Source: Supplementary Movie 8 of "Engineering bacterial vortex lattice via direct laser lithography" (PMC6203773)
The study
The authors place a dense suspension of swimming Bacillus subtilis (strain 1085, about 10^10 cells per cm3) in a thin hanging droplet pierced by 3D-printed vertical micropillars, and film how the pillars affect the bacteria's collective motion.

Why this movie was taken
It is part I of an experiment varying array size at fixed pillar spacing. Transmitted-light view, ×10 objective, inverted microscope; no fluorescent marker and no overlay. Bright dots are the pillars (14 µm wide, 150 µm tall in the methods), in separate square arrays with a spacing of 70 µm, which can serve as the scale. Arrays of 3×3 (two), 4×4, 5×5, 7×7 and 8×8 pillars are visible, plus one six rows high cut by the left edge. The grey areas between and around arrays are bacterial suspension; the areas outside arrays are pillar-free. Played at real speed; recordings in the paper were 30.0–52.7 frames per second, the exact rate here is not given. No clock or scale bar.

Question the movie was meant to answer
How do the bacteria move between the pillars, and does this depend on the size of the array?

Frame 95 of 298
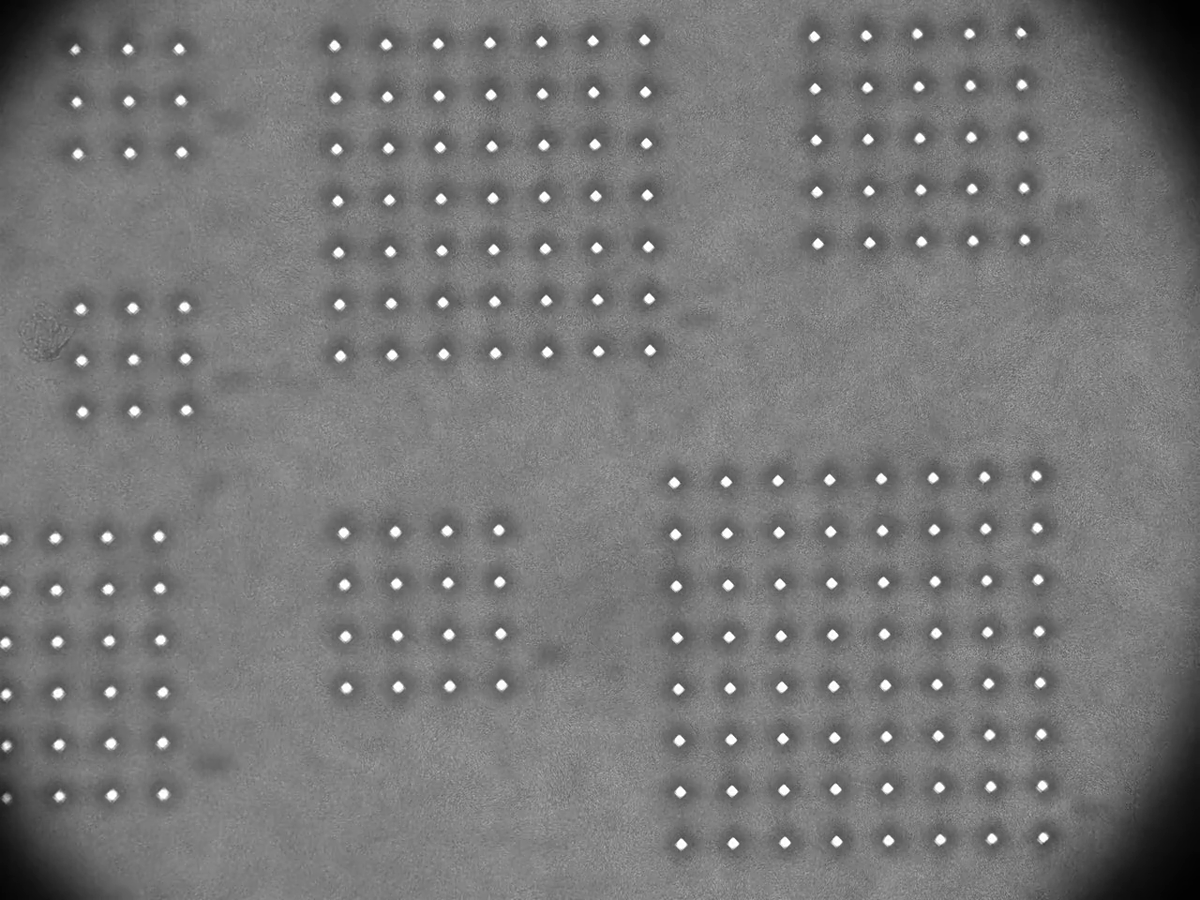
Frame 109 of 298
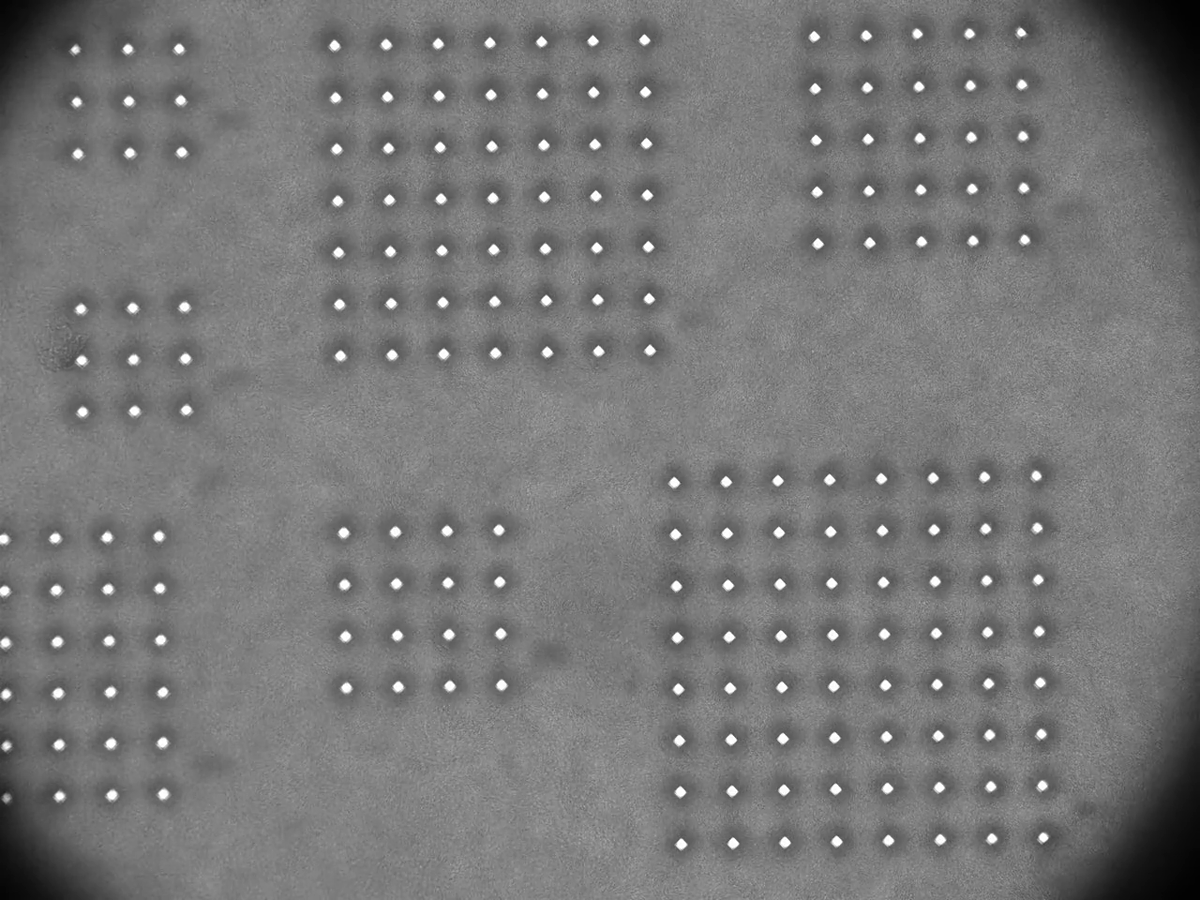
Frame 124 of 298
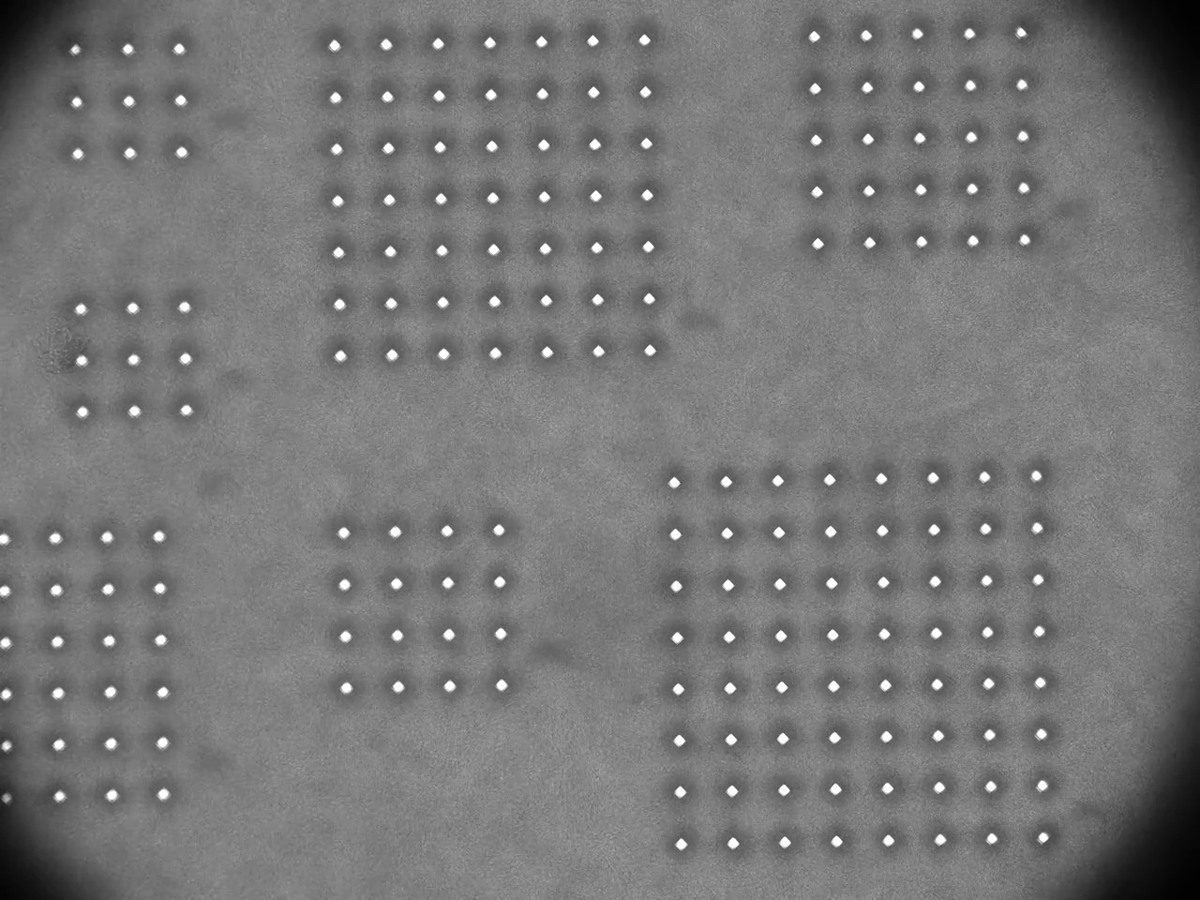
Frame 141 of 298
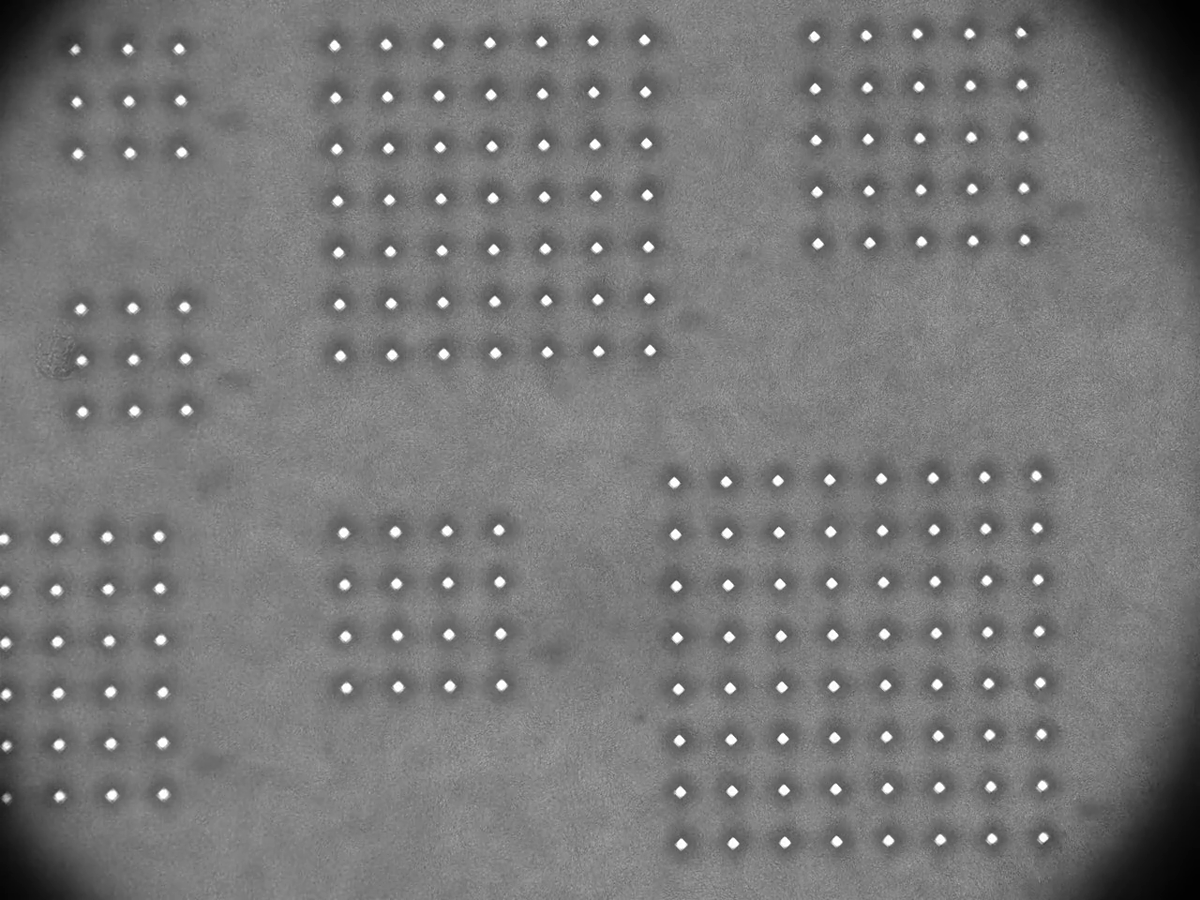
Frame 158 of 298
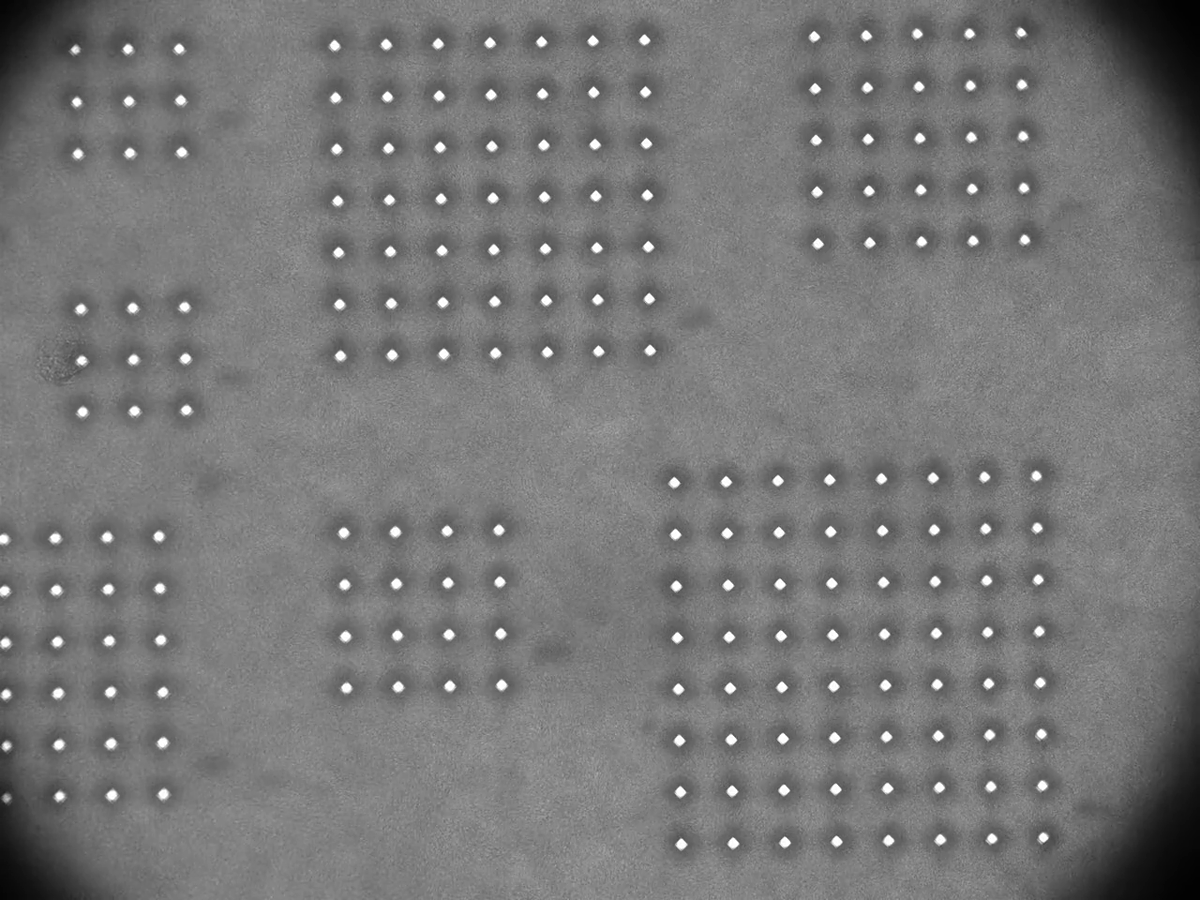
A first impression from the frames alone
Flip of the array's checkerboard coincides with release of the clump from its edge pillar. Seen: the clump travels inward until about frame 109, at a time when the lower 3×3 array was fully alternating (frame 95). It then stalls at the middle-row edge pillar through frame 188 and starts moving outward by frame 205. At frame 205 the array again alternates, but with every compartment turning opposite to its sense when it last alternated (frame 158). Established: two counter-rotating whirls drive a shared stream along the line between them, and swapping both senses reverses that stream. The middle-row pillar sits at the outer end of that line. Inference: the flip may have turned an inward stream into an outward one, so a small array could act as a switchable trap and ejector for cargo. The reverse cause, the clump disturbing the edge whirls until the array flips, is also possible. This is one event and may be coincidence, since the array also loses alternation in between.

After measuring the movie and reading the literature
Clump's motion mostly follows currents outside pillars
A drifting clump did leave a pillar just after two neighbouring bacterial whirls reversed, but it had approached against their stream and kept leaving when the stream turned back, so in this one event the whirls do not act as a trap-and-release switch.

Against the claim first: the switch cannot be tested properly, because only one clump docks once, and the main test came out against it. In 2 of 4 movement episodes the clump went opposite to the stream that should have driven it.

The first reader saw a clump come in to the lower 3x3 array, stall at a pillar and leave once the four whirls had swapped sense. The track is real. An aggregate about 80 µm wide touches the left middle pillar near frame 105, slides along it and moves outward from about frame 186. Supplementary Movie 10 is the authors' spin overlay of the same recording, aligned frame for frame and continuing to 133 s, and my velocimetry agrees with it wherever rotation is strong. The checkerboard at frames 71-92 is reversed at 148-155 and restored at 197-204. So 155 and 205 are opposite, but the clump approached under the same checkerboard under which it left.

The stream between the two left whirls follows their spins as expected (r=0.80). It pointed outward while the clump came in, inward during most of the stall, outward from about frame 180, and strongly inward near 239 while the clump kept leaving. Over the encounter the correlation with clump motion is -0.24.

Flow outside the array, measured clear of the clump's own texture, tracks the clump at r=0.73 and 0.71. Simple rings farther out are weaker and not significant, and the clump may drag nearby fluid. Advection by outside turbulence is therefore the favoured inference, not a demonstrated cause.

Some results favour a narrower reading. The left pair reversed a few frames before release, and only 4.1% of moments in the record fall within ten frames after a reversal in that direction. During contact the correlation with the pair is 0.39, but p is 0.12 against the rest of the record. The stream also follows the clump 40-50 frames later (r about 0.55), which hints that the clump may affect the whirls. These rest on one event and on windows chosen afterwards. Flips also occur without the clump: 31 left-pair flips in this array's record, 20 in the clump-free upper array. A later approach without contact gave mixed evidence.

The paper already explains flips in small arrays by turbulence acting on the perimeter, and Supplementary Fig. 12 shows their weak order. Carriage of passive particles by bacterial turbulence is known. What is left is one possible flip-assisted release.

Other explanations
1) Local kick: while touching the pillar, the clump was nudged off by the left-pair reversal. About 22%. For: right sign, leads by about 3-6 frames (0.1-0.2 s, within the smoothing); contact window (100-230) r=0.39 with the pair, no shifted control within the window reached it; the 4.1% coincidence above, chosen after seeing the event. Against: r=0.39 gives only p=0.12 against the rest of the array's spin record, stream r=0.18, p=0.07; the outward pull at 191-197 came with the stream slightly inward (+0.05 to +0.13); n=1.
2) Whole-array switch as proposed (inward before, outward after): about 2%; approach and departure share checkerboard A.
3) Clump drives the flips: about 6%. For: the stream follows clump velocity 40-50 frames later, r=0.55-0.56, no shifted control reaching it (few independent episodes, lag chosen after a scan). Against: the same array has 31 left-pair flips and 13 full-checkerboard flips over 133 s, most with no clump present; the upper 3x3 array, with no clump, has 20 and 5. So the clump is not necessary; influence on particular flips is untested.
4) Artefact: unlikely. No repeated frames; one jump at frame 250, after the release; authors' overlay gives the same spins.

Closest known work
Nearest: PMC6203773 (source, opened): same arrays; frequent noise-driven flips in small arrays reported; clump not discussed. PMC9145994 (opened, keyword passages): bacterial turbulence carries passive tracers superdiffusively; same advection, no pillar lattice in the passages read. PMC11929451 (opened, keyword passages): vortex reversal of bacterial suspensions in isolated wells; closed wells, no cargo in the passages read. PMC4742889, PMC8463610: openings only; vortex lattices in simulated active fluids. Left as new: only the single possible flip-assisted release; five limited searches found no paper on it.

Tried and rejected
Tests the claim needs: (a) stream sign before and after: run, fails for the approach; (b) order of flip and release: run, flip first by 3-6 frames; (c) clump against spins over the record: run, no link; (d) repeat with other dockings or beads: cannot be run, none available; (e) outside flow without clump texture: run, positive.
Second approach, Movie 10: first entry (frames 547-617) is mostly with the pair inward, which fits the switch; closest approach (624-722) is with the pair outward or mixed and departure (785-799) with it turning inward, which does not. The clump is cut by the image edge, so its centroid is biased and this decides nothing.
A small fleck (frames ~2400-3473) moves past these arrays; not quantified against spins. Upper 3x3 spins as negative control: r=0.09, p=0.83-0.86. Texture scan of Movie 9: no persistent clump at the sampled frames.
Corrected from my first version: the outside flow had looked near zero at 182-188; with the mask it is outward. The first version also omitted the direction-specific 4.1% and the evidence for rival 3.

